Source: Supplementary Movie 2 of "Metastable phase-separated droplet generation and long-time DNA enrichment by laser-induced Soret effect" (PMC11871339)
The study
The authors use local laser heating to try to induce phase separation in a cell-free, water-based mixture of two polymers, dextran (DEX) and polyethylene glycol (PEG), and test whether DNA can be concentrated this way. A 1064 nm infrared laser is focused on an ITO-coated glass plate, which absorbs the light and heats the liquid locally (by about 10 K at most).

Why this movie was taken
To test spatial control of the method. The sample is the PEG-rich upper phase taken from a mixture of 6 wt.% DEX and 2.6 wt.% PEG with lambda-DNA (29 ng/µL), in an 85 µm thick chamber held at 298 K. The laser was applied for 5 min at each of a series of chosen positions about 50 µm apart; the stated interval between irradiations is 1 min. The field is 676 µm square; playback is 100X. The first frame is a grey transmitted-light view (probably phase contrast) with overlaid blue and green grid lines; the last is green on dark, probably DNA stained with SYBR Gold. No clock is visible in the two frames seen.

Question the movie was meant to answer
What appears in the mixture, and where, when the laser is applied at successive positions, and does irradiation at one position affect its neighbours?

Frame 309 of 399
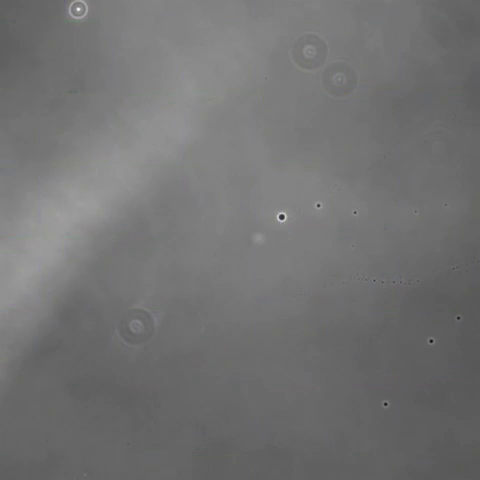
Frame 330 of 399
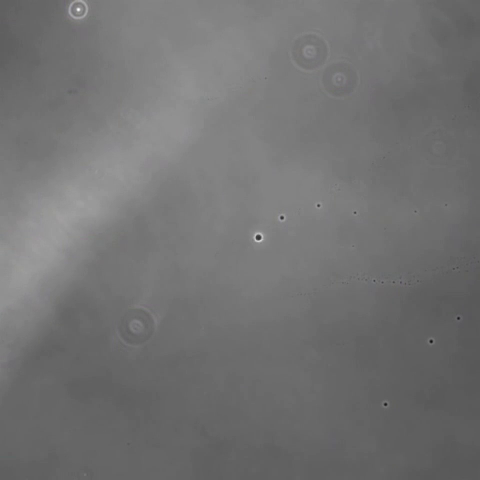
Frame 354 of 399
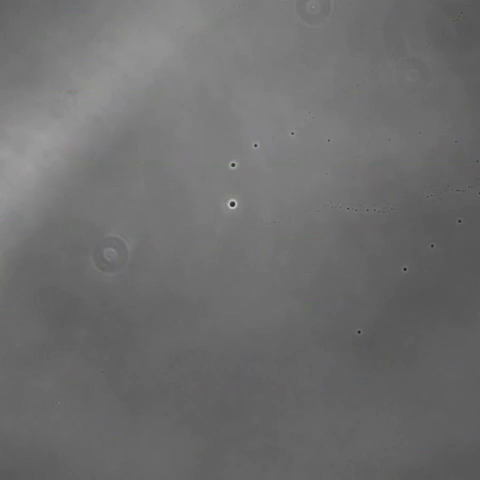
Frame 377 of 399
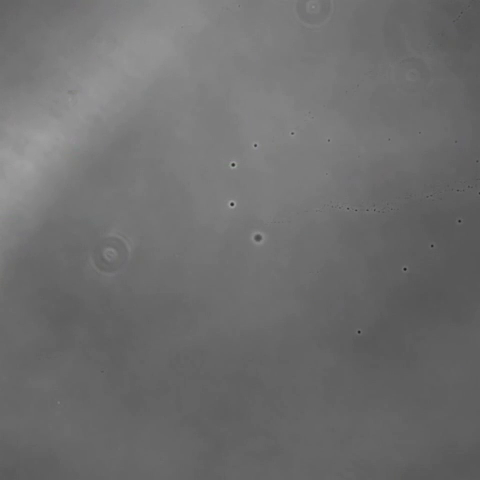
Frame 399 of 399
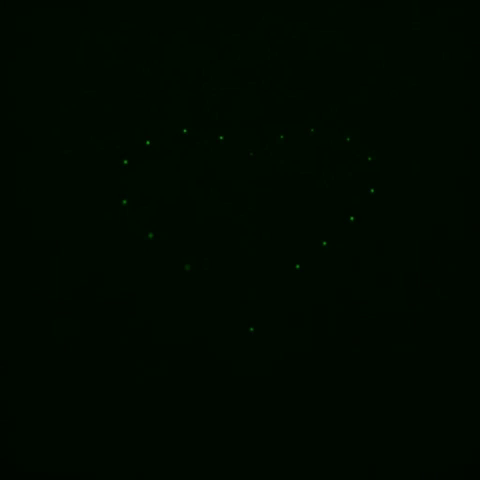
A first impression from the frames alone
DNA signal seems to lag the droplet: the newest, widest droplets are broad and dim, and somewhat older, shrunken ones are compact and bright. Seen: going back from the seventeenth to about the thirteenth site, the DNA spot changes from broad and dim to small and bright, while transmitted-light size falls. My earlier estimate put the newest spot's total signal at little more than half that of the thirteenth to fifteenth, so simple compaction may not explain it. Inference: dextran-rich liquid may form first and take up long, slow lambda-DNA afterwards, or DNA may be kept away from the hot centre until cooling. As dextran leaves, DNA could be left behind and compacted, turning a dextran-rich droplet into a DNA-rich remnant. Established knowledge: dextran-rich phases can take up DNA, and PEG can compact it. Weakness: there is one fluorescence view, and defocus, dye temperature response or a just-heated sample could dim the newest spot.

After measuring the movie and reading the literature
Fresh droplets look dim; late DNA uptake unproven
In the single final DNA image the newest of 17 laser-made droplets is wide and dim and slightly older ones are small and bright; the paper already reports DNA concentrating as droplets shrink, and whether the newest one also holds too little DNA in total cannot be settled from one droplet.

What cannot be tested comes first: there is one fluorescence frame, one droplet of the newest age, and no focus series, so a time course of total DNA cannot be measured here.

The visible pattern is real. From site 17 back to 13, DNA spots narrow from sigma 1.93 to 1.21 px and peaks rise from 37 to 121, monotonic in five of five, none clipped. Site 17's total is 0.61-0.63 of sites 13-15, as the first reader estimated, if the display is linear; gamma 0.7-1.5 moves this from 0.71 to 0.44.

The broad-to-compact part is ordinary and published. Site 17's estimated diameter, about 10 µm, is normal for a fresh droplet. The paper shows DNA brightening about threefold by 51 min while dextran fades and attributes this to condensation on shrinkage. A droplet after the same 5 min heating is filled with DNA at time zero. Enrichment times diameter cubed, read by eye for one droplet, falls from the first point: 1.0 at 7 min, 0.70 at 51, 0.40 at 77. From 7 min this meets the reader's own refutation test.

The claim that total DNA starts low is neither shown nor excluded. Site 17 is the lowest of the twelve sites 6-17, 2.5 SD below the other eleven. It also started smaller than sites 13-16, and dividing by half-width cubed makes it ordinary (rank 9 of 12). But that scaling is assumed. Among sites 6-16 the fitted slope is only 0.72 and size does not significantly predict DNA (p = 0.23); on that fit site 17 remains at 0.76 of expected, z = -2.0, and it holds about 0.7 of the DNA of similar-width sites 11 and 12. Against an age effect, site 10, about 40 min older, is equally low (738 against 703; 0.74 of its own expectation). Two other results fit shrinkage poorly: sites 6-9 have not lost DNA with age, and one published droplet peaks near 500 min.

Heat-dimmed dye is unlikely, because the laser focus lies on empty background in frame 399. DNA kept off the hot centre has precedent without droplets, but Fig. 3b shows no ring. Gelling is untested.

Fig. 7 is the same heart later, with 19 sites; site 17 is compact and bright there, but clipping forbids totals.

Verdict: observation confirmed; concentration by shrinkage is supported and already in the paper; an early DNA gain is a weak lead (15%).

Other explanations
(a) A real early gain of DNA after heating, 0 to about 7 min (about 15%). For: totals rise over the newest four sites; site 17 lowest of 12; low also on the fitted size relation (0.76) and against similar-width sites 11-12. Against: site 10 equally low at about 40 min older; Fig. 3b filled at t = 0; totals fall from 7 min in Fig. 4 (one droplet).
(b) DNA held off the hot centre until cooling: a possible cause of (a), included in its 15%. For: DNA leaves the hot spot in water or dextran alone (Supp. Fig. 18), and forms a faint ring in a one-phase DEX/PEG sample that fades within 200 s (Supp. Fig. 19). Against: no ring or hollow in Fig. 3b.
(c) Optics or display (about 15% as main cause of the low total): gamma moves the ratio 0.44-0.71; only 8-bit compressed video. Against: total changes little with aperture (683 to 733, radius 5 to 9 px) and the width is that of a normal fresh droplet.
(d) Heat-dimmed dye (about 1%): the focus is off site 17 in frame 399; rapid cooling is inferred.
(e) Gel-like DNA-rich remnant: untested. DNA outlasting dextran is in the paper; its fluidity argument rests on Movie 3, made without DNA.

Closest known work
PMC11871339 (source, opened) is nearest: same system, reports DNA concentration rising as the droplet shrinks and dextran leaves. Left as new: only the low total of 1 newest droplet of 17, which is not established as an age effect.
PMC4390863 (passages opened): DNA aggregates inside dextran-rich microdroplets near the critical point; asks whether DNA enters formed droplets or seeds them; dextran gathers round laser-trapped DNA. No DNA amount over time.
PMC8694483 (passages opened): DNA coils lie inside dextran-rich droplets and move to the interface when compacted by spermidine; no shrinkage.
PMC9544409 (search opening only): dextran-rich droplets take up assembled DNA structures; no laser heating mentioned.

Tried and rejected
My own earlier statement that the deficit 'disappears when scaled to starting size' is withdrawn: it holds for cubic scaling only, and the fitted slope (0.72) leaves site 17 at z = -2.0. Rejected as causes: clipping (maximum 121/255), aperture loss, laser still on site 17. Age as the only predictor fails (site 10, sites 1-5). No DNA channel in other movies. Fig. 7 rejected for totals because clipped. Gamma could not be excluded.

